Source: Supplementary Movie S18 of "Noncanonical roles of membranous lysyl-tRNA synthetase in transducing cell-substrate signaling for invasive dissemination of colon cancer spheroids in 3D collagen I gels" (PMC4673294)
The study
The authors embed spheroids of human colon cancer cells in 3D collagen I gels (2 mg/ml), film them by time-lapse, and test how KRS and adhesion signalling molecules affect cell behaviour.

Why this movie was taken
It belongs to a set testing the adhesion kinase FAK. HCT116 parental spheroids, which express KRS, were transduced for 12 h with adenovirus carrying HA-tagged R454 (kinase-dead) FAK, then embedded; imaging began about 3 h later. Single grey-scale panel without fluorescent markers. The printed clock runs from 00:00 to 001:21.29, read as day:hour.minute (about 45.5 h). The legend's frame interval is unclear ("every minute for 30 min"), and many frames in the file are repeats. Scale bar 40 µm.

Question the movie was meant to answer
How do the spheroids and their cells behave in the collagen gel over time when kinase-dead FAK is expressed?

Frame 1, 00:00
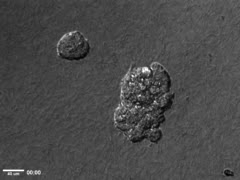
Two clusters of HCT116 colon cancer cells sit in a fibrous collagen I gel, held together by cell-cell adhesion (in this line, largely E-cadherin junctions) and touching the matrix only through their outer cells. In other work, such border cells grip collagen with integrins. Clustered integrins recruit FAK, which autophosphorylates at Y397, brings in Src and, through paxillin and ERK signalling, drives adhesion turnover, protrusion and traction. The study links KRS to this adhesion signalling. Kinase-dead R454 FAK can probably still occupy adhesions but signals poorly, so the experiment asks whether KRS-expressing spheroids can still send cells into the gel. No marker shows which cells express it, and the condition itself is inferred.

About 3 h after embedding, both clusters remain cohesive, with no separate cells migrating in the gel around them. The smaller, about 60 µm across, has a smooth, rounded border, suggesting tight packing and cortical tension. The larger, roughly 100 by 150 µm, is lobed, with rounded cells bulging from its lower margin, probably because smaller aggregates have joined or packing is loose. A thin spike at its upper shoulder and a pointed cell on its flank could be early protrusions, but a single frame cannot show whether they are advancing.

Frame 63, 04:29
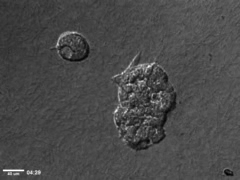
The larger cluster is doing two things at once: its cells are packing together, and a few border cells are probing the collagen. The rounded cells bulging from its lower margin have largely merged into a smoother outline, mostly within the first hour, probably as cadherin contacts spread and actomyosin tension tightened the surface.

The spike on its upper shoulder was a real protrusion: it lengthened to about 30 µm beyond the border, mainly in the first 2.5 h, then largely held. A second, beside it, emerged and broadened into a wedge. The pointed flank cell, by contrast, did not advance. The smaller cluster rounded up, extended a short, thin process and developed a curved internal boundary, perhaps a rearranged cell or a small cavity.

Actin-driven extension therefore still occurs, but no cell has detached. Weak FAK signalling could limit adhesion turnover and traction, as could intact cell-cell junctions; without a control, the movie cannot separate these.

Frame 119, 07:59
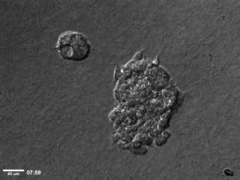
The larger cluster's compaction did not last: its surface is loosening while border cells keep exchanging one protrusion for another. Its lower margin briefly drew to a point around 05:29, then broke into separate rounded bulges, and the near flank also became lobed. These cells probably have weaker junctions or stronger cortical contraction locally; stress or early cell death could look similar. All still appear attached.

The long upper spike shortened and thickened as its base filled in, while the neighbouring wedge withdrew by about 06:00; a thin flap stands near there at 07:59. A new spike rose on the other shoulder by 04:59 and persisted. From about 06:00, the far flank spread a thin, fringed sheet, now reaching roughly 15 µm into the gel, probably lamellipodium-like. Such turnover argues against frozen adhesions, though which cells express R454 FAK is unknown.

The smaller cluster stays round: its process has partly retracted and its internal boundaries have sharpened, favouring cell rearrangement over a simple cavity.

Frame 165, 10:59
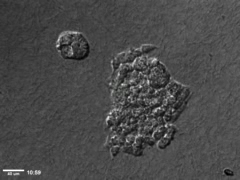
The larger cluster has moved from turning over protrusions to spreading collectively: cell bodies are following the leading edges outward while staying attached. On the far flank, the thin sheet sharpened into a wedge by about 09:29. From about 09:59 granular cell bodies filled it, so this protrusion was productive. Its straight to slightly concave edges suggest actomyosin tension between adhesion points, although traction is not measured.

On the upper shoulder, border cells formed an elongated strip that joined the former flap. Its tapered leading cell advanced roughly 25 µm along the cluster's border, and a groove now separates part of the strip from the main mass. The opposite shoulder's spike had withdrawn by 09:29. Lower border cells remain rounded and loosely packed, one with a pointed tip.

Adhesion and force transmission are therefore sufficient for advance, perhaps through residual endogenous FAK, FAK-independent signalling or untransduced cells. The smaller cluster loses its process but stays compact, so the response differs between clusters.

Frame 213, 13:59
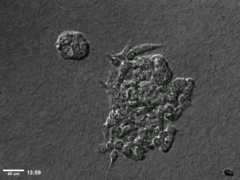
The larger cluster is passing from collective spreading toward release of individual cells. On the upper shoulder, the strip has resolved into separate elongated cells as its groove widened into a gap. The leading cell tapers about 10-15 µm farther along the border. Behind it, another put out a spike from about 11:59 and became branched by 13:29, and both still seem linked at their bases. This spindle-like form suggests weakened cadherin contacts and stronger grip on collagen, though neither is measured.

At the lower margin, the pointed cell has moved outward on a narrow process and now barely touches its neighbours, which remain round. The near flank has also raised fine spikes.

The far-flank wedge held straight edges until about 13:29, then became lobed as a notch opened beneath it, probably through local loss of adhesion or tension. The compact smaller cluster only rearranges internally. Thus any R454 FAK present has not prevented cells from starting to dissociate, but without controls its influence remains unknown.

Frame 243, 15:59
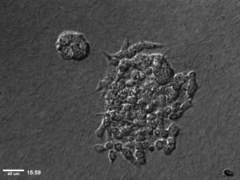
The larger cluster keeps loosening and spreading from most of its border, but its cells move out as linked groups rather than breaking free. On the near flank, a cell stretched out from about 14:59 into a club shape with its body outward and a narrower base still joined to the mass. Higher up, granular cells bulged into the gel where only fine spikes had been. The far-flank wedge pushed its upper tip outward by roughly 10-15 µm, while its lower cells separated into a chain of distinct bodies, probably as contacts between them weakened.

The apparent release has stalled elsewhere. The upper shoulder's leading cell gained no ground, and the cells behind it now lie end to end with it, so the earlier "separate cells" look more like a connected chain, although it still extends new spikes. The pointed lower cell shortened its process without advancing, perhaps because its adhesions could not hold. Such stalling would fit weak FAK signalling, but equally retained cell-cell contacts. The smaller cluster is essentially unchanged.

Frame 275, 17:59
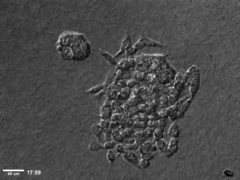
The larger cluster is sending out more strands, as border cells change from round to spindle-shaped and pull outward while still joined to their neighbours. On the near flank, the granular bulge sharpened by 16:29 and became a spindle cell reaching roughly 20 µm farther into the gel. On the upper shoulder, a cell body filled the fixed spike, and the rear cell turned outward, its tip advancing about 10 µm toward the smaller cluster. The foremost cell again gained little ground.

The far-flank chain stretched into an end-to-end strand and a gap opened behind it. This suggests tension carried through surviving junctions, so the earlier inference that contacts there were weakening now looks less likely.

Elsewhere cells retract or stall: the near-flank club cell shortened and rounded by about 16:59, and the pointed lower cell stayed put, although its neighbour edged outward on a thin neck. Any R454 FAK present has therefore not blocked polarised advance. The smaller cluster stays compact.

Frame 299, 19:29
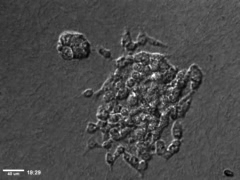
The larger cluster is now releasing cells: links that held at 17:59 are thinning or parting. On the near flank, the spindle cell's body rounded by 18:29 and moved about 15 µm outward, leaving a gap to the spike behind it while keeping a fine process ahead. On the upper shoulder, the rear cell shortened and moved roughly 10 µm toward the smaller cluster by 18:59, trailing at most a thin tether. The chain beside it also lost its visible bridge to the mass, leaving a small group still joined internally.

Shortening with forward displacement suggests that actomyosin contraction pulled the rear free as junctions yielded, although hidden threads could remain. Any R454 FAK present therefore has not prevented release.

Lower border cells draw out new spikes as gaps open between them, and interior cells look more distinct, probably from looser packing. The far-flank strand narrows at a joint but holds. The smaller cluster stays compact.

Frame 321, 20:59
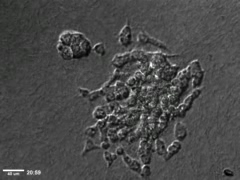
The larger cluster is now coming apart from within as well as at its edge, because its cells are losing neighbours faster than they regain them. On the upper shoulder, the small chain split by about 19:59. One cell pulled in its rear, became oval and points a fine process into the gel, while its former partners stay stretched along the border. The freed rear cell has lost its tether, crossed another 10 µm or so by 20:29 and rounded beside the smaller cluster, apparently touching it. Chance contact, shared collagen fibres or a soluble cue could explain that direction.

Clefts have opened beneath the upper band of cells and along the near flank, probably as outward tension outpaces weakened junctions. Collective movement persists: a follower filled the near-flank spike and reached the leading cell, so that separation was reversible. A far-flank group narrowed into a strand whose tip advanced about 15 µm, and the upper border extended a new thin spike.

The smaller cluster stays round, shifting only its internal boundaries.

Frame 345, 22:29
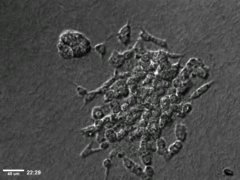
The larger cluster is now shedding cells from its strands, when a leader pulls forward harder than the junction behind it can hold. On the far flank, the strand's tip advanced about 25 µm as its joint thinned by 21:59. By 22:29 the leader is a separate spindle, while the cell behind it has rounded at the border. That sequence suggests tension rose until the junction yielded and the follower recoiled, although a fine thread could remain.

At the lower margin, a cell rounded its body and steadily drew out a process that reached almost 30 µm, so extension does not require the body to stretch. Close by, a small round cell shrank from roughly 15 to 10 µm and turned dark, probably a dying cell. A near-flank cell spread into a spiky fringe by 21:59, and the leading spindle above it put out a fine filament without moving its body much. Any R454 FAK present has therefore not prevented strong protrusion or detachment.

The freed cell beside the smaller cluster has stalled without merging, so its earlier approach looks less like sustained attraction. The smaller cluster stays compact.

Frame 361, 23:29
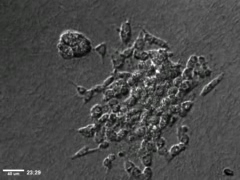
The larger cluster's shed leader now completes its release and migrates as a single cell. At 22:59 a fine tail still reached back toward the rounded follower, so detachment was not quite finished at 22:29. By 23:29 the tail was gone and the whole spindle had advanced about 20 µm. Such a pause followed by a jump suggests that the rear adhesion or tether held until contraction broke it. The follower has become pointed again on the same side.

Other border cells sort productive protrusions from failed ones. The branched lower cell dropped one arm and stretched about 15 µm outward, still joined to a round neighbour, while the near-flank fringe consolidated into one tapered front. The roughly 30 µm process at the lower margin collapsed to a stub, and the thin upper-border spike withdrew, perhaps because neither gripped collagen firmly.

On the upper shoulder, a border cell extended back into contact with the elongated cell, so some separations remain reversible. The smaller cluster stays compact.

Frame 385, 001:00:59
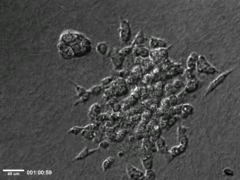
The larger cluster keeps dispersing, with cells freed at its edge and followers reaching out behind them. The shed far-flank spindle migrates in steps: its front lengthened by 00:29 while its rear held, then the whole cell moved forward, its tip about 20 µm ahead overall. That order fits adhesion at the front followed by contraction and rear release. Behind it, a rounded cell spread into a wedge pointing toward the leader, perhaps following collagen the leader aligned, though fibres are not resolved.

On the upper border, the elongated cell parted from its neighbour by 23:59 and recoiled into a short, rounder body, as if tension had outlasted the junction. Near-flank cells instead stay linked: the tapered front advanced about 15 µm and now carries a cell body on a narrow neck.

Inside, clefts sharpen between slanting rows of cells, probably as packing loosens. The freed cell beside the smaller cluster lost its process and rounded up without moving on. The smaller cluster stays compact.

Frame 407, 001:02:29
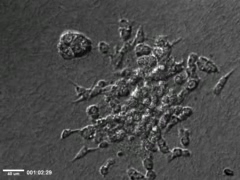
The larger cluster keeps dispersing, as its migrating cells alternate between reaching forward and pulling up the rear. The freed far-flank spindle is in the second phase: its front crept only a few micrometres while its tail withdrew roughly 15 µm, mostly after 01:29, gathering the body at the back. Contraction against a gripping front, with release of rear adhesions, would explain this. The wedge behind it broadened instead of following, so my suggestion that it was tracking the leader gains no support.

Release continues on the lower far flank, where a bent pair parted into two cells by 01:59. The near-flank leader advanced about 15 µm yet stays tethered by a lengthening neck, so junction strength differs between sites. At the upper border, a granular cell rounded and a spike lengthened, while another large round cell became distinct beneath; loosening, mitotic rounding or stress could produce such shapes.

The freed cell beside the smaller cluster regained a process without moving away. That cluster remains compact.

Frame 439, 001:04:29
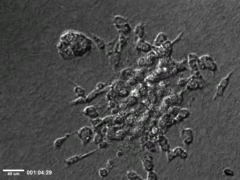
The larger cluster keeps dispersing as trailing junctions are stretched thin, mostly after 03:59. The near-flank leader advanced about 15-20 µm and drew its neck into a fine thread, while the cell behind it stood more clear of the mass. The spindle below also moved its body outward, leaving a long straight tail that now barely reaches, or has left, its round neighbour. Contraction pulling on a gripping front would explain both. In the near-flank strand above, the spiky front resolved into a rounded cell and a tapered one.

The far-flank spindle did not take its next step: its front held while a tail regrew about 10 µm backward, making it bipolar, so forward polarity was not sustained. A round cell nearby respread, which argues against dying there. At the upper border, the large round cell became lobed; division is possible but unproven.

The freed cell beside the smaller cluster stretched out against its border, so contact is renewed, without merging. The smaller cluster stays compact.

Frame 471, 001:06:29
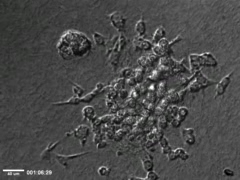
The larger cluster now completes two of the releases it was straining toward. The near-flank leader stayed threaded to its neighbour until about 05:29. By 05:59 a gap had opened, and the leader is now a flattened spindle whose front is roughly 25-30 µm farther into the gel, which fits contraction breaking the tether. The spindle below fanned its front into a fork by 05:00, then drew its tail clear of its round neighbour. Higher on this flank, a strand's leading cell drew out a process about 35 µm long, ahead of its body.

On the far flank, the broad cell behind the stalled bipolar spindle became star-shaped and extended an arm that now appears to touch it. So reach toward that leader is possible after all, though chance or shared fibres could explain it. The pair above flattened into an angular block, suggesting tension between adhesions rather than separation.

The freed cell beside the smaller cluster lost contact again by 05:29, so that attachment was weak. The smaller cluster stays compact.

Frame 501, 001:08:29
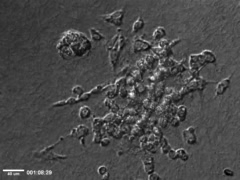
The larger cluster's border cells are now cashing in protrusions: bodies advance into processes at the front while rears pull free. On the near flank, the strand's leading cell filled its 35 µm process without its tip advancing much, and the strand straightened into an end-to-end chain. That process was therefore productive, and its joints hold under tension. The spindle farther down kept its long tail until about 07:30, then lost roughly 35-40 µm of it within half an hour, leaving only a faint thread, as expected when contraction breaks a held rear adhesion.

Contact is also regained: by 06:59 a thin, beaded link again joined the near-flank leader to its follower, so my earlier "completed release" was reversible or never fully complete. From about 07:30 the lower spindle's front also converges on the leader's front. Shared collagen fibres or simple overlap could bring them together.

On the upper border, an oval cell and a triangular cell parted from their partners, and a round near-flank cell also stands free. On the far flank, the angular block became lobed, perhaps as tension eased, while the star-shaped cell's arm still appears to touch the stalled spindle. The smaller cluster stays compact.

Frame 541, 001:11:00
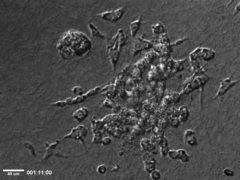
The larger cluster keeps dispersing while its freed cells repolarise, and several rounded border cells become motile shapes. On the upper border, the oval cell tapered into a wedge, the triangular cell elongated and the fixed spike gained a swollen cell body, so that protrusion proved productive. The freed cell beside the smaller cluster became a spindle by about 10:29 and stood clear again.

On the near flank, the beaded link held until about 10:29 and now shows a gap. The lower spindle still lies against the leader's front. An elongated body separated ahead of them, so the flattened "leader" may have been two overlapping cells, although division or a shed fragment is possible.

On the far flank, the star-shaped cell lost its arm to the stalled spindle by 09:00, lengthened toward the angular block and trailed a straight thread some 40 µm into the gel, perhaps along a stretched fibre. The spindle now grows another process outward.

From about 09:59, cells that were never part of either cluster enter at the far corner of the view, so later free cells there cannot be counted as shed from this one. Clefts widen within the mass. Any R454 FAK present has not prevented repolarisation. The smaller cluster stays compact.

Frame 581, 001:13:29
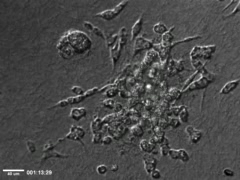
The larger cluster keeps dispersing, and its border cells now commit to long polarised shapes. On the upper border, the wedge and the triangular cell stretch into spindles. The swollen spike's tip advances about 25 µm while its cell body thins into it, as expected if a gripping front draws the body out. The far-flank spindle, stalled earlier, moves again: its rear withdraws roughly 15 µm, which fits contraction with rear release, although the collagen grip is not measured. Its front now meets the edge of the view, so how far it advanced cannot be read.

Contacts remain negotiable. On the near flank, a beaded thread rejoined leader and follower from about 11:30, so the gap at 11:00 was not a lasting break. The freed cell beside the smaller cluster lengthens until its tail meets the upper-border pair.

The far-flank block spreads into a sharper-cornered shape, and the strand beneath it opens into two arms. Beyond it, spindle cells from outside the view extend long processes inward. The mass loosens further. The smaller cluster stays compact, although its internal boundaries sharpen, so dispersal remains specific to one of the two clusters.

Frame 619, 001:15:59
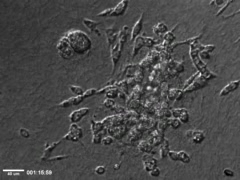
The larger cluster's dispersed cells are now re-forming contacts into strands while others break away, so invasion stays partly collective. On the far flank, the angular block drew out into a curved, end-to-end strand. By 14:59 its upper arm appeared to meet the upper-border spike, bridging two outgrowths; tension between adhesions or shared collagen fibres could guide this, though overlap could mimic contact. A lobed remnant sits beside it.

On the near flank, the leader drew out into an elongated cell still linked to its follower, and the lower spindle became distinct again as a thin cell pointing at the leader's front, so two separate outgrowths meet there. The small body ahead elongated, rounded by 14:59, then advanced about 15 µm in the last half hour, making a passive shed fragment less likely. A free round cell nearby also tapered.

Contact is lost elsewhere: the freed cell beside the smaller cluster left the upper-border pair by 14:29, shortened into two lobes, then respread as a wedge; whether it divided is unclear. It now stands 10-15 µm clear of the smaller cluster, which remains compact, with its internal boundary sharper.

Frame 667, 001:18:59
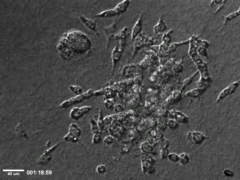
The larger cluster's strands are now being pulled straight and remodelled under tension, while formerly round cells spread and polarise. On the far flank, the bridge to the upper border persists as a taut, narrow link, so the contact inferred at 15:59 looks real. Below it, the thicker of two arms stayed pinned to a border cell until about 18:00-18:29, then parted and recoiled into a rounder body; the thinner arm still holds. Unequal junction strength or adhesion would explain this.

The near-flank chain becomes a smoother, straighter column, consistent with renewed close cell packing. Farther out, the lower spindle collapsed from about 40 µm long to a short, lobed body by 16:59 and gathered against the leader's front, as if its rear let go while its front stayed held. The leader's link to its follower thins, and the small body ahead flattens, which favours a living, adherent cell. Round cells on the upper border and far flank also gain pointed processes.

The far-flank spindle extends about 15 µm back toward the mass, showing that migration is not uniformly outward. The smaller cluster stays compact, only shifting its internal boundaries.

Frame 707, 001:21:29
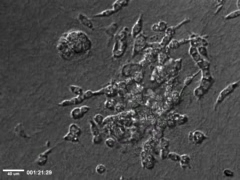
The larger cluster ends the movie still remodelling: border cells pull in some arms as others reach out. On the upper border, a cell threw out a process roughly 30 µm long by 19:59 and held it. Nearby, the elongated pair facing the smaller cluster lost its long tail and became compact, consistent with contraction after rear release. A pointed cell beside them became two touching round bodies by about 20:59; division is plausible, but chromosomes are not visible.

On the far flank, the recoiled arm reached back to its border cell around 19:29-19:59, failed to hold and folded into the strand, while the thinner arm and the bridge persist. The near-flank column did not stay smooth: it became beaded with a narrow neck, so the tighter packing was temporary. The cell gathered at the leader's front rounded up with it, yet the leader's thread holds.

The smaller cluster became more knobbly without shedding cells, probably through internal rearrangement. Spindle cells from outside the view remain at the far corner. Overall, any R454 FAK present did not prevent partly collective dispersal from one cluster; without controls, whether it slowed dispersal remains open.

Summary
Invasion from these HCT116 clusters depends on the balance between cell-cell junctions and the outer cells' grip on collagen, with actin protrusion and probably actomyosin contraction supplying the force. At 00:00 both clusters are cohesive. The larger one smooths its lower margin by 04:29 while extending spikes, then loosens by 07:59. From about 10:00 cell bodies fill the far-flank protrusion, and by 15:59 linked groups spread from most of the border. Releases begin around 18:00-20:00. By 23:29 a far-flank spindle migrates alone, and other cells have left the upper border. Such cells often extend the front, then withdraw the rear, as expected when contraction works against a gripping front. The larger cluster's footprint, gaps included, roughly triples in 30 h and then levels off, partly because cells reach the edge of the view. On day 1, strands and single cells coexist: an end-to-end chain stands at 08:29, and by 21:29 a strand bridges two outgrowths while the central mass is loose and full of clefts. Many contacts break and re-form. From about 10:00 on day 1, unrelated cells also enter at the far corner. The smaller cluster stays compact throughout and keeps nearly the same area, mainly rearranging its internal boundaries.

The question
The movie answers this partly. If it shows the R454 FAK condition, spheroids exposed to that virus can still disperse: the larger cluster spreads by 15:59, has shed migrating cells by 23:29, and by 21:29 on day 1 has strands and single cells around a loosened core. In fibroblasts, R454 FAK weakens adhesion to collagen and invasion of dense 3D matrices [PMC5311912], so clear inhibition might have been expected. The neighbouring movie that is probably the control virus (S17) also loosens and sheds a few cells within about 30 h, while the probable KRS knockdown (S19) stays compact with fine spikes. Dispersal here therefore does not resemble S19, but cannot separate R454 from control, and each is one field with few clusters. The smaller cluster sheds no visible cells, so the response is not uniform. Stalls, retractions and reattachments would fit weakened FAK signalling, but ordinary migration includes them too. There is no HA or phospho-FAK readout, the condition is inferred, and untransduced cells may have done the invading.

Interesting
1. Two clusters in one gel behave oppositely: one disperses, the other stays round for 45.5 h. Size, packing, junction strength, a retained basement membrane or uneven transduction could explain this. The difference is clear; its cause is unknown. Film many spheroids across sizes, then stain for HA, E-cadherin and laminin.

2. Separation is reversible. The near-flank leader and follower repeatedly lose and regain a thin, beaded link, and a second spindle converges on the leader's front from about 07:30 on day 1. The link could be a retraction fibre or membrane tether that guides cells back together. I am moderately sure, since thin links may leave focus. Membrane and E-cadherin reporters in 3D, with laser cutting, would test this.

3. A freed cell reaches the compact cluster at about 20:59 and touches it repeatedly for some 12 h without merging, then stands about 10-15 µm clear. The cluster may lack accessible cadherin or have a matrix coat; chance or shared fibres could explain the proximity. Contact is likely, the cause speculative. Track many such encounters while imaging collagen fibres, and repeat them after laminin digestion.

